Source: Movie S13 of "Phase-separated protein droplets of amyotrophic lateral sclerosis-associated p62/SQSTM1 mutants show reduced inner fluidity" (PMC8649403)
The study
P62 is a selective-autophagy adaptor that gathers with ubiquitinated proteins into droplets in cells. The authors take missense mutations linked to amyotrophic lateral sclerosis, frontotemporal degeneration or Paget's disease, located in and around the LC3- and KEAP1-binding regions, and test binding, NRF2 activation, autophagic turnover and the properties of p62-positive structures.

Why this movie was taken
It is one of ten photobleaching movies (S11-S20), one for wild type and one for each mutant; this one is D337E. Human Huh-1 cells were transfected with GFP-tagged p62 and used about 24 h later. The single grey channel is GFP-p62 fluorescence. The central portion of a p62-positive structure (chosen at about 1.6-1.9 µm diameter) was bleached with a 488 nm laser and then followed. One panel; printed clock 0 to 20 min; scale bar 1 µm. It is not stated whether the first frame precedes the bleach.

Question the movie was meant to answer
After bleaching, does GFP fluorescence in the bleached region change over time, and if so how fast and how far?

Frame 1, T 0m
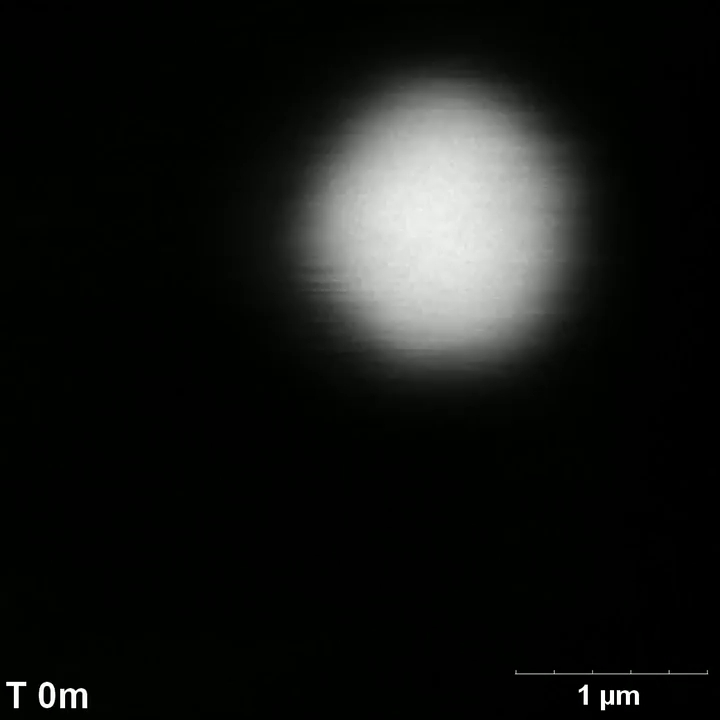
P62 polymerises through its PB1 domain and binds ubiquitinated proteins through its UBA domain. Together they condense into droplets, which in other work exchange p62 with the cytosol and recruit LC3 through the LIR motif for autophagic engulfment, while the neighbouring KEAP1-binding region sequesters KEAP1 and so frees NRF2. D337E replaces one acidic residue with another right beside the tryptophan at the LIR core, so it could weaken LC3 binding without necessarily disturbing the PB1-ubiquitin network that holds the droplet together.

In this Huh-1 cell, GFP-p62 D337E has gathered into one rounded body about 1.5 µm across, with the surrounding cytosol nearly black. The mutant therefore still concentrates strongly, although a dilute cytosolic pool could lie below the display range. The rounded outline fits a liquid-like condensate, but shape alone cannot show that its molecules move. Fluorescence is highest across the middle and falls only toward the rim, with no dark core, so this is most likely the pre-bleach state.

Bleaching the centre will destroy GFP fluorescence there without removing the protein. Any return of signal must then come from unbleached p62 moving in from the rim or the cytosol; a lasting hole would mean p62 is held in a slowly exchanging, gel-like network.

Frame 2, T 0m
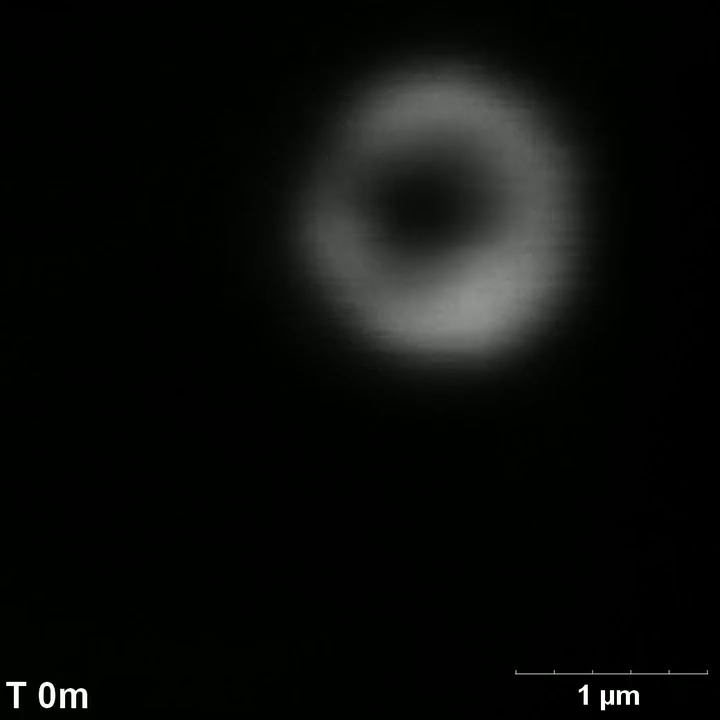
The laser has destroyed GFP fluorescence in the core of the p62 D337E body, leaving a nearly black centre inside a fluorescent shell, which confirms that the first frame was pre-bleach. The body keeps its outline and position, so the p62-ubiquitin assembly most likely remains intact, with dark p62 still filling the core.

The shell has also fallen, on average to about half its earlier brightness. The loss is uneven: the side nearest the slightly off-centre hole keeps less than a third of its signal, and the far side keeps about two-thirds. That pattern fits bleaching light spilling outward better than a distinct p62 subdomain, although some exchange of bleached and unbleached molecules during the pulse could contribute. The steep contrast between core and shell shows that p62 did not fully mix across the body before this image was taken, but not yet whether it mixes over minutes.

With so much fluorescence lost, internal mixing alone could only even out the dimmer remainder; return to the original brightness would need fresh GFP-p62 from the cytosol.

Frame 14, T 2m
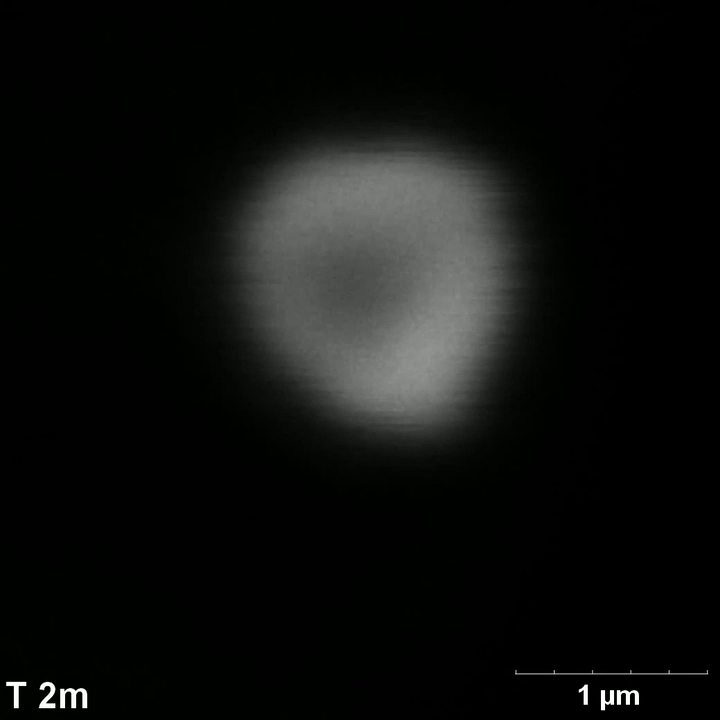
GFP-p62 D337E is moving back into the bleached core, so this body is not a fixed solid. The core has risen from nearly black to about two-thirds of the typical shell brightness, or just over half of the brightest side. Roughly 70% of this gain came in the first minute and then slowed, while the hole lost its sharp edge, as expected if p62 keeps unbinding and rebinding within the PB1-ubiquitin network. Freely diffusing protein would cross this distance in well under a second, so multivalent binding probably sets the pace.

The brightest side of the shell has kept its brightness, while its dimmer sides have brightened, and the total signal of the section has grown by about a quarter. Internal mixing within this plane explains the evening-out but not the net gain, so p62 probably also arrives from the cytosol, or from parts of the body outside the focal plane. A focus change could contribute.

The body has drifted about half a micrometre and become slightly angular; passive movement, a neighbouring structure pressing on it or a tilt could explain this. A dim core and one brighter side remain, so mixing is incomplete.

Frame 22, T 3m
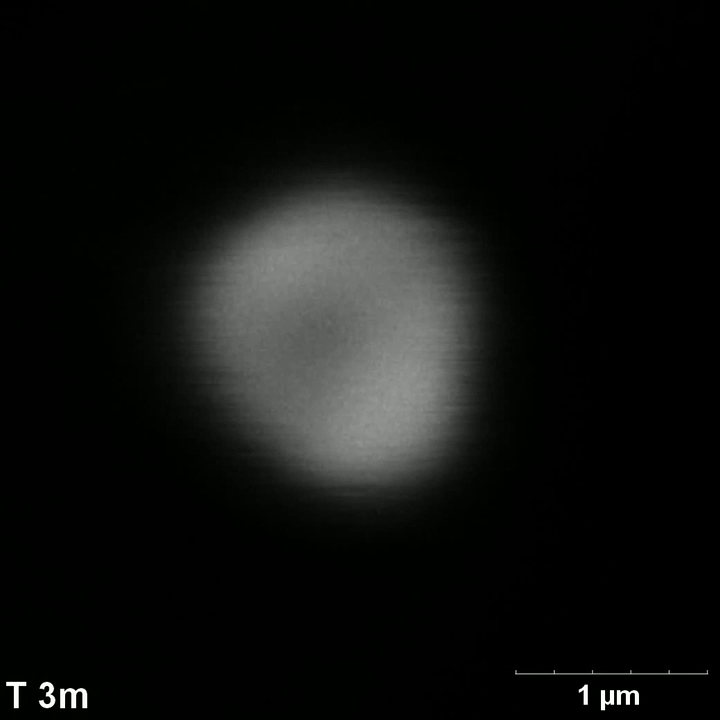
GFP-p62 D337E keeps filling the bleached core, but more slowly than in the first minute: the core now reaches roughly two-thirds of the brightest side and about 80% of the typical shell brightness, and the hole has softened into a shallow, oblique dim band. Slowing is expected as mixing runs down its own gradient, so it need not mean that some p62 is immobile. Crossing a few tenths of a micrometre in minutes still fits repeated unbinding and rebinding within the PB1-ubiquitin network.

The brightest side has not dimmed while the core gained. Internal mixing alone should draw that side down, so supply from the cytosol or from out-of-focus parts of the body remains likely, although a small focal shift could mimic it.

The body drifted about another 0.3 µm. Its angular corner softened early in the interval, but by the end one side tapers and the body is slightly longer than wide, so it has not settled into a rounder form. Surface tension could soften a corner of a liquid-like droplet, but so could rotation or a neighbour ceasing to press on it. The persistent bright side shows that p62 is still not fully mixed.

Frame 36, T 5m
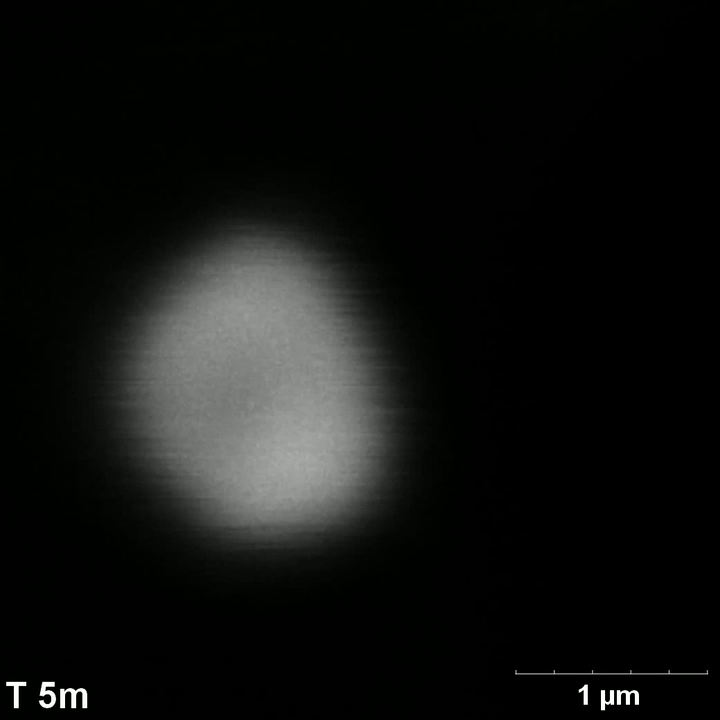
GFP-p62 D337E continues to mix through the body, and the bleached core has nearly caught up with its surroundings. It now reaches roughly 90% of the typical shell brightness, though only about three-quarters of the brightest side, and persists as a faint dim patch. Most of the p62 there can therefore exchange within about five minutes. This fits a slow, viscous or gel-like condensate better than a fixed aggregate.

The shell has brightened too, including its brightest side, which internal mixing within this plane should only dim. That strengthens the case for fresh p62 arriving from the cytosol or from less-bleached parts above and below, although rotation or a focal shift remains possible. Even so, the section averages only about two-thirds of its pre-bleach brightness.

The body was at its roundest near 4 min, then became egg-shaped with one flattened side as it drifted about half a micrometre in total. That brief rounding was therefore not a lasting surface-tension relaxation. Unseen neighbours are probably deforming a soft body, or a non-spherical one is turning.

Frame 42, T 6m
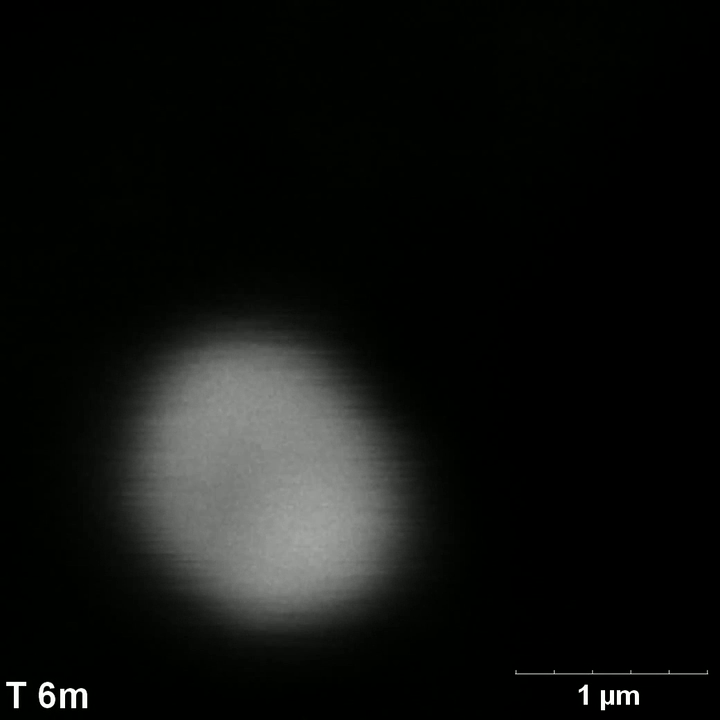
Evening-out of GFP-p62 D337E has almost paused over this minute: the former core stays at about 90% of its surroundings, and the side that was least bleached remains the brightest, with the same contrast as before. The remaining gradient is small, so little net flow is expected even if every molecule is mobile, and a minute is short for p62 to cross the whole width of the body. Overall brightness has barely changed and stays below the pre-bleach level, so any supply of fresh p62 from the cytosol or out-of-focus parts is now slow, at most.

The body stayed nearly in place at first, then moved about half a micrometre through the cytoplasm as its pointed end became blunter, giving a smoother oval. Its bright side kept the same orientation, so it mostly translated rather than spinning in the focal plane; tilting out of plane remains possible. Cytoplasmic flow, a push from neighbouring organelles or whole-cell movement could carry it, and the change in outline fits a soft body yielding to its surroundings, though it does not prove fluidity.

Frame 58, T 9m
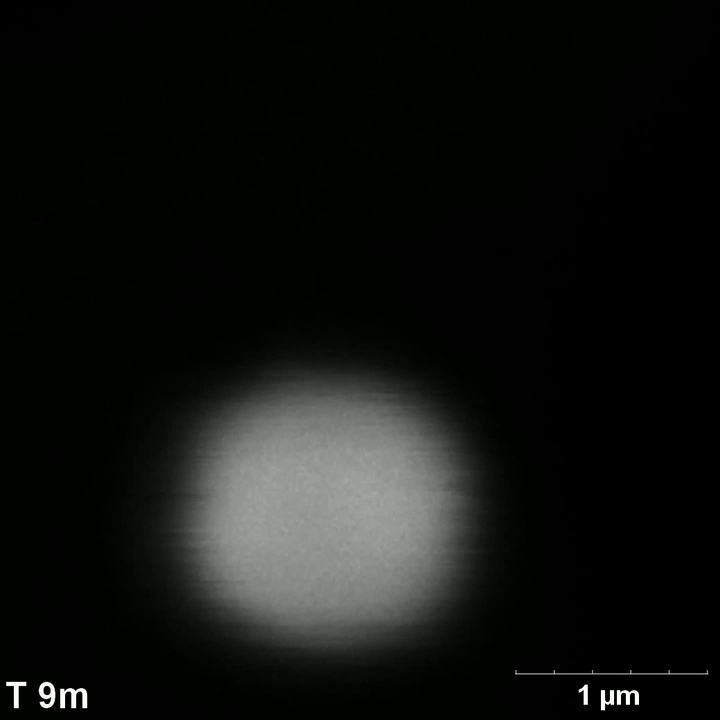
GFP-p62 D337E is now almost evenly spread through the body: the former core merges with its surroundings, and only a trace of a brighter flank remains. This came unevenly. The bright side held its contrast until about 7.3 min, then weakened by about half up to 8 min, and was almost gone by 8.7 min.

Just after 8 min the body abruptly reoriented, its long axis swinging by roughly 65° between two successive images about 20 s apart. The brighter side swung the same way, as expected if the whole body turned, probably pushed by cytoplasmic flow or neighbouring organelles. The section looked flattened and slightly dimmer at 9 min, then became nearly round. Relaxation under surface tension could explain the rounding, but so could an egg-shaped body viewed closer to end-on. Any roll would also bring a different section into focus, so not all the last evening-out need be p62 exchange.

Overall brightness has risen only by about 6% and remains below the pre-bleach level, consistent with extensive internal mixing and, at most, slow net supply from the cytosol or out-of-focus parts.

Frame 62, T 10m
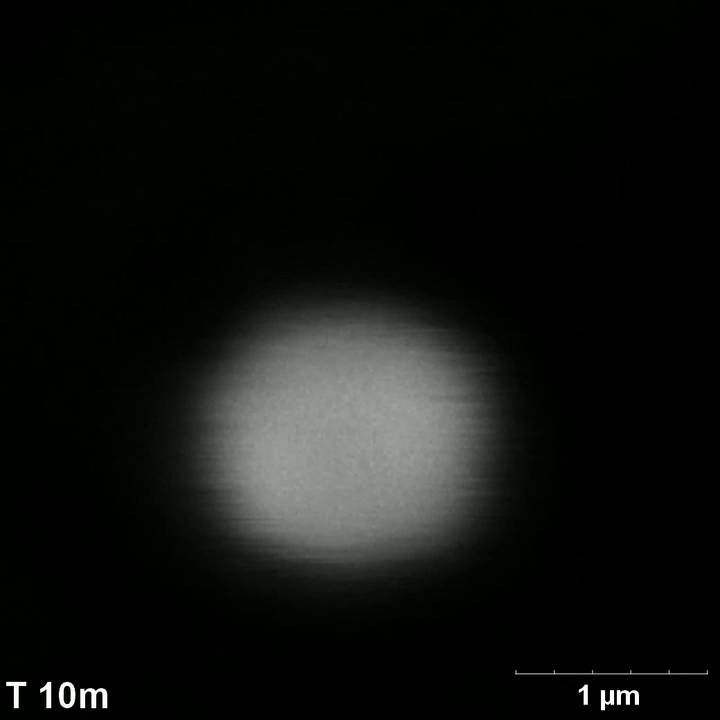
GFP-p62 D337E has reached a plateau: the protein stays almost evenly spread, with the former core indistinguishable from its surroundings and flank differences no larger than frame-to-frame flicker. Overall brightness is also steady and still below the pre-bleach level. A mixed but dimmer body is what one expects if bleached p62 remained in the condensate and spread among the fluorescent molecules, so the shortfall need not mean an immobile fraction. Little new GFP-p62 seems to be entering from the cytosol, unless slow entry is being offset by bleaching during imaging.

The body first shifted by about 0.1 µm, then reversed and moved nearly half a micrometre within roughly half a minute. This reversal fits jostling by cytoplasmic flow or neighbouring organelles better than sustained motor-driven transport, although with no landmark in view, movement of the whole cell or stage drift could do the same. The outline became slightly more oval with a softer margin, so the near-round shape at 9 min was not a settled relaxation; a small tilt or gentle squeezing could explain both.

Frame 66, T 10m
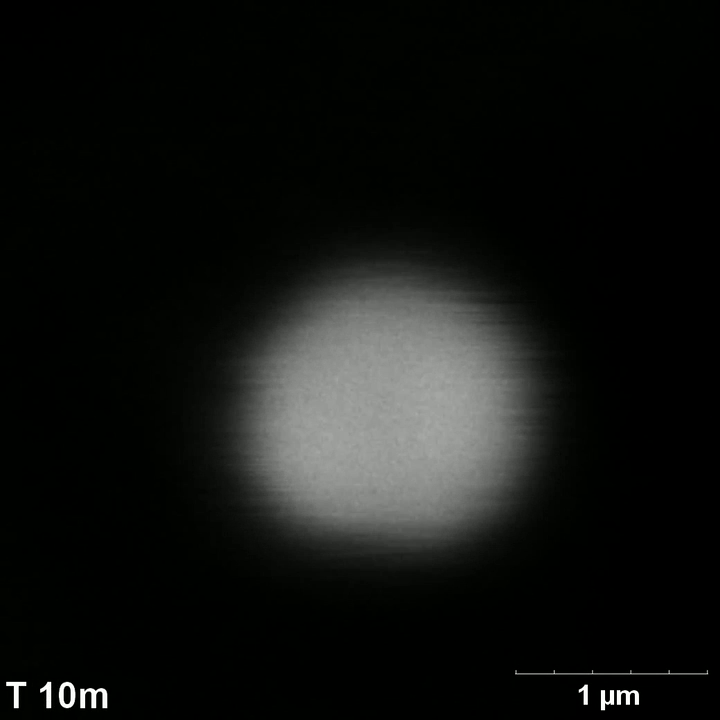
GFP-p62 D337E stays evenly mixed, with no sign of the former bleached core and no brightness change larger than frame-to-frame flicker. The plateau therefore holds, although this interval is too short to reveal slow supply from the cytosol or gradual fading.

The body itself is still being jostled. It barely moved at first, then shifted about a quarter of a micrometre, obliquely onward from its last large move rather than back along it, without the bright interior smearing or splitting. Movement as one unit fits a cohesive PB1-ubiquitin network whose molecules exchange while the assembly holds together. Stop-and-go displacement probably reflects cytoplasmic flow or contact with organelles, but cell movement or stage drift cannot be excluded.

Its outline has become slightly rounder, with one side a little flattened. A soft body relaxing from a gentle squeeze could do this, as could a small tilt; given its repeated changes in shape, this is not evidence of lasting rounding by surface tension.

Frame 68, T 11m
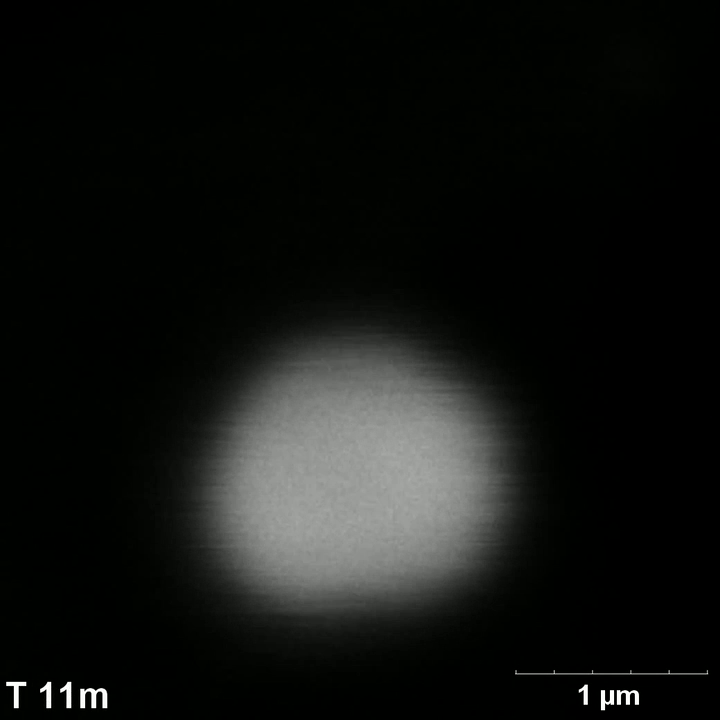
GFP-p62 D337E remains at its mixed plateau: the interior is evenly bright, no trace of the bleached core has returned, and overall brightness matches the previous frame. Exchange between labelled and bleached p62 presumably continues, but with the two populations already intermingled it no longer changes the picture. Any net entry of fresh GFP-p62 from the cytosol is still too small to see.

The body moved another 0.35-0.4 µm or so as one unit and changed from nearly round to a blunt dome, narrower and fading more gradually at its trailing end, with a broader, flatter leading side. A soft condensate pressed against an unseen organelle or cytoskeletal element could take this shape. A tilt that leaves the narrow end partly out of focus would look similar, and would explain its dimness without any loss of p62 there. The loss of the rounder outline again argues against a settled, surface-tension-driven shape.

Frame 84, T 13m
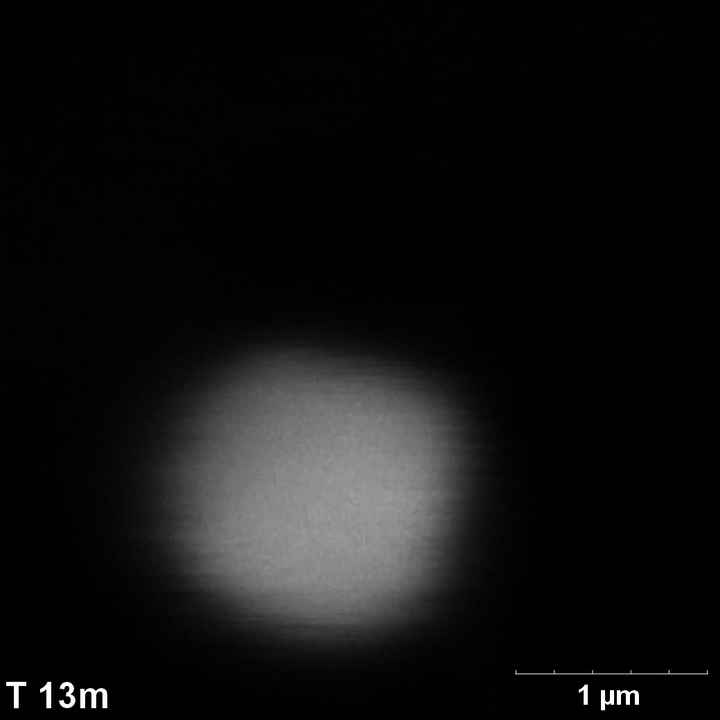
GFP-p62 D337E is still mixed through the body, but the body's visible section changes in a way that interrupts the plateau. Until about 12 min the interior stayed evenly bright. By 13 min the flank facing away from the brighter side fades gradually into the cytosol. Soon after, near 13.3 min, the whole section abruptly dims by almost 30% for a single image, brighter side included, and has mostly recovered about 20 s later, leaving the shaded flank and a deficit of about 10%.

Loss of p62 or bleaching during imaging could not reverse so quickly, and exchange in this body takes minutes. A brief excursion of the body out of the focal plane is most likely, although a momentary drop in illumination would look the same. Free exchange should also erase the flank's gradient, not create one, so that flank is more likely tilted, thinner or partly out of focus than depleted of p62. The plateau therefore still reads as mixing with little visible resupply.

The body wandered back and forth, most quickly after 12 min, for a net shift of about 0.2 µm. Its dome rounded up, then became a blunt-cornered form. These reversals again favour jostling over directed transport, and the repeated reshaping fits a soft body pushed by neighbours or one that rolls.

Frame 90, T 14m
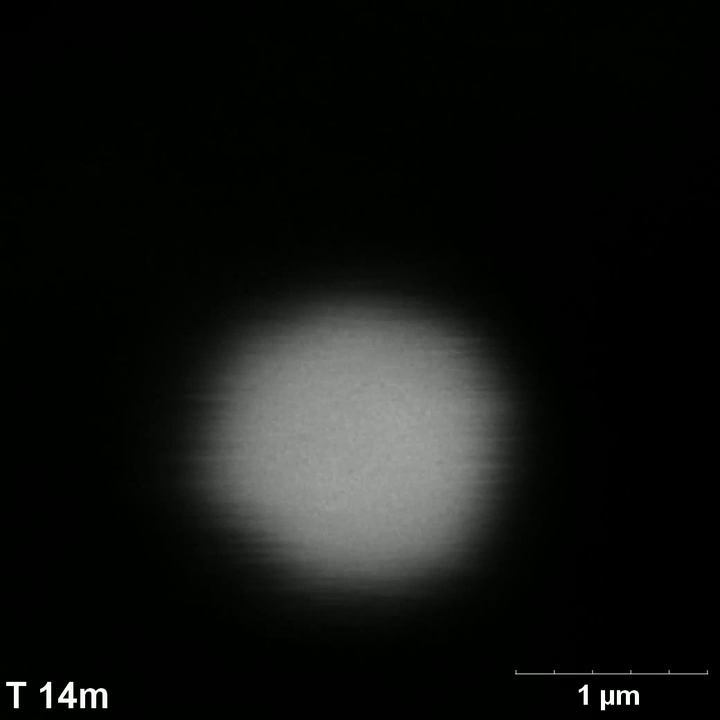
GFP-p62 D337E is evenly bright across the body again: the flank that looked dimmer at 13 min has regained most of its brightness, largely at the start of this interval, and its margin has sharpened. The slight overall dimming has also reversed. Both changes favour the earlier reading that this flank was tilted or partly out of focus, rather than depleted of p62, and argue against bleaching during imaging as the main cause of that dip. Exchange within the droplet could also refill a depleted flank, but it would not explain why the gradient appeared after mixing. This is a return to the plateau, not a new phase of recovery from the cytosol.

The body moved about a third of a micrometre as one unit, slowly at first and then faster, while its blunt corners softened into a rounder outline with one flattened side. A soft condensate released from one contact and pressed at another could do this, as could a small roll.

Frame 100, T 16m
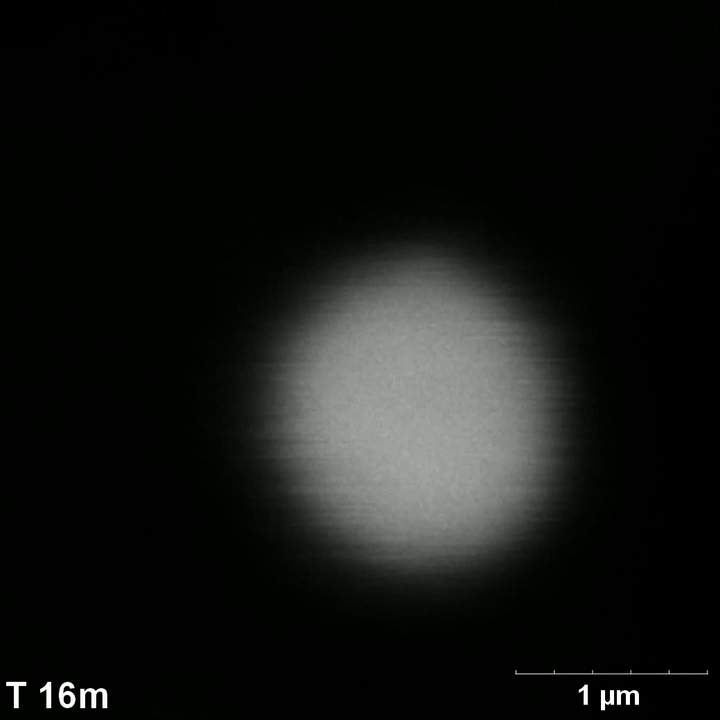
GFP-p62 D337E remains at its mixed plateau. The interior is evenly bright, no bleached core reappears, and overall brightness is steady, still below the pre-bleach level. Six or so minutes without a clear further gain suggest that net supply of fluorescent p62 from the cytosol is very slow, or is balanced by bleaching during imaging.

The body first drifted about a quarter of a micrometre, then turned back and travelled roughly half a micrometre within about a minute, for a net shift near 0.35 µm. Another reversal fits jostling by the cytoplasm better than sustained transport, though cell movement or stage drift remains possible.

Its outline became blunt-cornered and almost as wide as long before the reversal. During the faster return it lengthened along its direction of travel, leaving a slight oval with a narrower leading end. A rolling non-spherical body or a soft condensate squeezed between neighbours could do this. With p62 evenly mixed, no internal landmark remains to separate the two.

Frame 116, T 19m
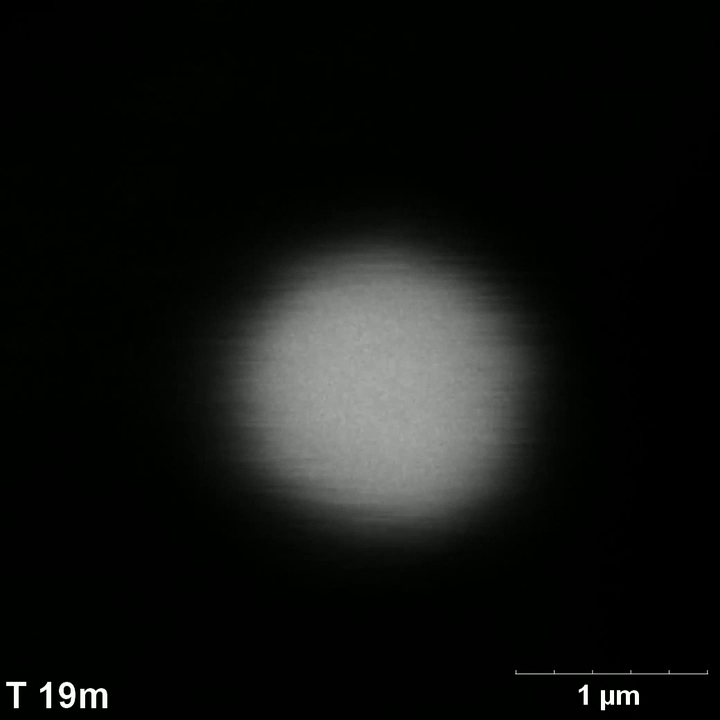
GFP-p62 D337E holds its mixed plateau almost to the end of the recording. The bleached core has not reappeared, and the interior is about as bright as before, still below its pre-bleach level. This extends the case for mobile p62 mixing within the condensate with little net supply from the cytosol, although slow entry balanced by imaging bleach would look the same.

The body wandered back and forth in steps of less than 0.2 µm, for a net shift near 0.2 µm, again more like jostling than directed transport. Its oval first shortened. Near 18 min it briefly showed a flattened side and a blunt corner, then became rounder within about half a minute. A soft condensate released from a neighbour could recover this fast, but so could a rolling one.

The visible section is now shorter along its former long axis. With brightness steady and no fragments visible, a different section through the body is more likely than loss of p62, though slight shrinkage cannot be excluded.

